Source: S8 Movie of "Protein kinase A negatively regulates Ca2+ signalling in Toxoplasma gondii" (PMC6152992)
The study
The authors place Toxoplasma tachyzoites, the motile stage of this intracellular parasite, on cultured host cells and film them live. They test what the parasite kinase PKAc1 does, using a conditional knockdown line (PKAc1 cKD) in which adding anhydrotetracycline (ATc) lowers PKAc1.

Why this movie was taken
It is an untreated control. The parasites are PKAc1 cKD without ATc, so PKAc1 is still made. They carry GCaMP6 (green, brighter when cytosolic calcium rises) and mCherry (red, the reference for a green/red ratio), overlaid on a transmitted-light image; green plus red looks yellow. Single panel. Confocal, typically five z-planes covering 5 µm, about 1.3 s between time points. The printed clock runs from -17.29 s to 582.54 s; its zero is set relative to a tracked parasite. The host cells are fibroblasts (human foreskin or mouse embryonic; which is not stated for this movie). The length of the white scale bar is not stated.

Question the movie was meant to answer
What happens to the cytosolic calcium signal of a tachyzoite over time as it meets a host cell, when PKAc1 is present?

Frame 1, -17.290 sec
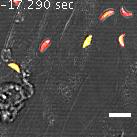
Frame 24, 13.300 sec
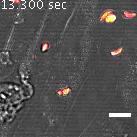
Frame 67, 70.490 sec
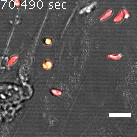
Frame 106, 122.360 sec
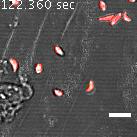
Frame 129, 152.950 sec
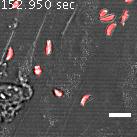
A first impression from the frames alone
Front lobe loses calcium signal before the rear lobe across the constriction. Seen: at about 13-16 s the body has two lobes, with the leading one dominated by mCherry while the trailing one keeps GCaMP6 signal. The whole cell is mCherry-dominated by about 21 s. Inference: calcium clearance may begin in the part already inside the host, through a local pump, loss of outside calcium entry across the enclosed membrane, or local signalling. The tight waist might slow mixing. Free calcium should equalise quickly along a cell this small, so a gradient lasting several seconds would be surprising. Depth differences between lobes, or GCaMP6 and mCherry being imaged at different moments or planes, could mimic it.

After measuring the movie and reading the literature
Front-red, rear-yellow invading parasite: calcium cause untested
In one Toxoplasma parasite squeezing into a cell, the front half looks redder than the rear for about 5 seconds; video compression sharpens this and puts the edge where it is but does not create it, and because the red is saturated the movie cannot tell a calcium difference from a display effect.

The tests that would decide this, an unclipped per-lobe ratio and a calcium-insensitive green control, cannot be run on this file. What follows concerns displayed colour in one parasite.

As a tachyzoite enters its host through a tight ring, its whole-cell calcium signal falls, as the paper reports. The first reader saw the front lobe red and the rear still yellow while the waist is present. That is visible in frames 22-26, and the body is red by frame 28. Across frames 19-28 the front has the lower green/red value in 9 of 10.

The sharp edge is misleading. It lies at x = 64, a boundary of the 16-pixel blocks that store colour, one or two pixels from the waist at about x = 62. But compression does not create the difference. Uniformly coloured model parasites, compressed similarly, differed less than the real one in 5 of 5 frames and in 6 of 6 frames by another measure. I first reported this as 4 of 5, which understated it.

The cause is untested. Red is clipped in about a quarter to nearly half of the pixels, and displayed green vanishes while the published ratio stays above roughly a fifth of maximum. Displayed colour is therefore not a ratio, and unequal thickness, depth or background could split it. I prefer this reading at about 50%. It has evidence against it: my model with a dimmer front matched the size of the split in only 1 of 5 frames, and the front lobe's red excess per pixel is higher, not lower, than the rear's.

Other movies do not settle it. In S7 the leading tip was redder than the middle in 4 of 4 frames, but so was the trailing tip. In S10 the front was lower in 5 of 6 frames of the fall, then higher in 3 of 4 later ones. S11 has a waist and a reddish front that cannot be measured. S9 stayed high around entry, and S12 was not viewed. Within this movie, 5 of 10 comparisons in other intermediate-coloured objects split by 0.23 or more, so such splits are not confined to the target.

Fig 5B shows this parasite but has no still from the interval, and its traces and S7 Fig are whole-cell. Five searches found no report of a calcium gradient across the junction. Front-first clearance remains possible at about 20%; raw planes would decide.

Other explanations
1. Front-first calcium clearance (pump, loss of outside entry, or slowed exchange at the waist). For: constant sign in frames 22-26 beyond simulated compression; S10 front lower in 5 of 6 frames of the fall; S11 by eye. Against: no true ratio; S7 trailing tip also red; S10 reverses in 3 of 4 later frames; frame 27 reverses; free calcium should equalise quickly over a few micrometres (established knowledge). About 20%. Mechanism wholly untested.
2. Real sensor difference not due to calcium: uneven GCaMP6 and mCherry distribution, or plane and channel timing. For: five planes, two lasers, channel order not found in Methods passages. Against: no direct evidence; pre-entry balance hidden by saturation. About 25%.
3. Compression alone. For: edge at a block boundary. Against: exceeded in 5 of 5 frames and 6 of 6. About 4%.
4. A second overlapping parasite. Against: continuous narrowing of one body. About 1%.

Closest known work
Nearest opened: PMC6152992 (source; passages and figures opened). Same: this parasite, same fall in signal during entry. Differs: ratio averaged over the cell. Left as new: only a displayed front-rear colour difference in one parasite, cause unknown. PMC4850295 (passages opened): GCaMP in Toxoplasma, warns that GCaMP is semiquantitative and non-linear; passages returned no front/rear gradient during entry. PMC6168857 and PMC11343207: not opened, abstract openings only, no entry gradient mentioned there. Five searches found no report of a calcium difference across the moving junction; they match titles and abstracts only.

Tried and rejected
Per-pixel green/red maps: rejected, colour is too coarsely stored. Compression alone: rejected by two simulations. Display model with dimmer front: not rejected but insufficient, chosen parameters, matches the observed size in 1 of 5 frames. Touching cells at frames 158-184 as a null: excluded, two parasites. S11 lobe measurement: failed. My first version counted 4 of 5 frames against the widest limit and called the finding an artefact at 75%; both withdrawn.

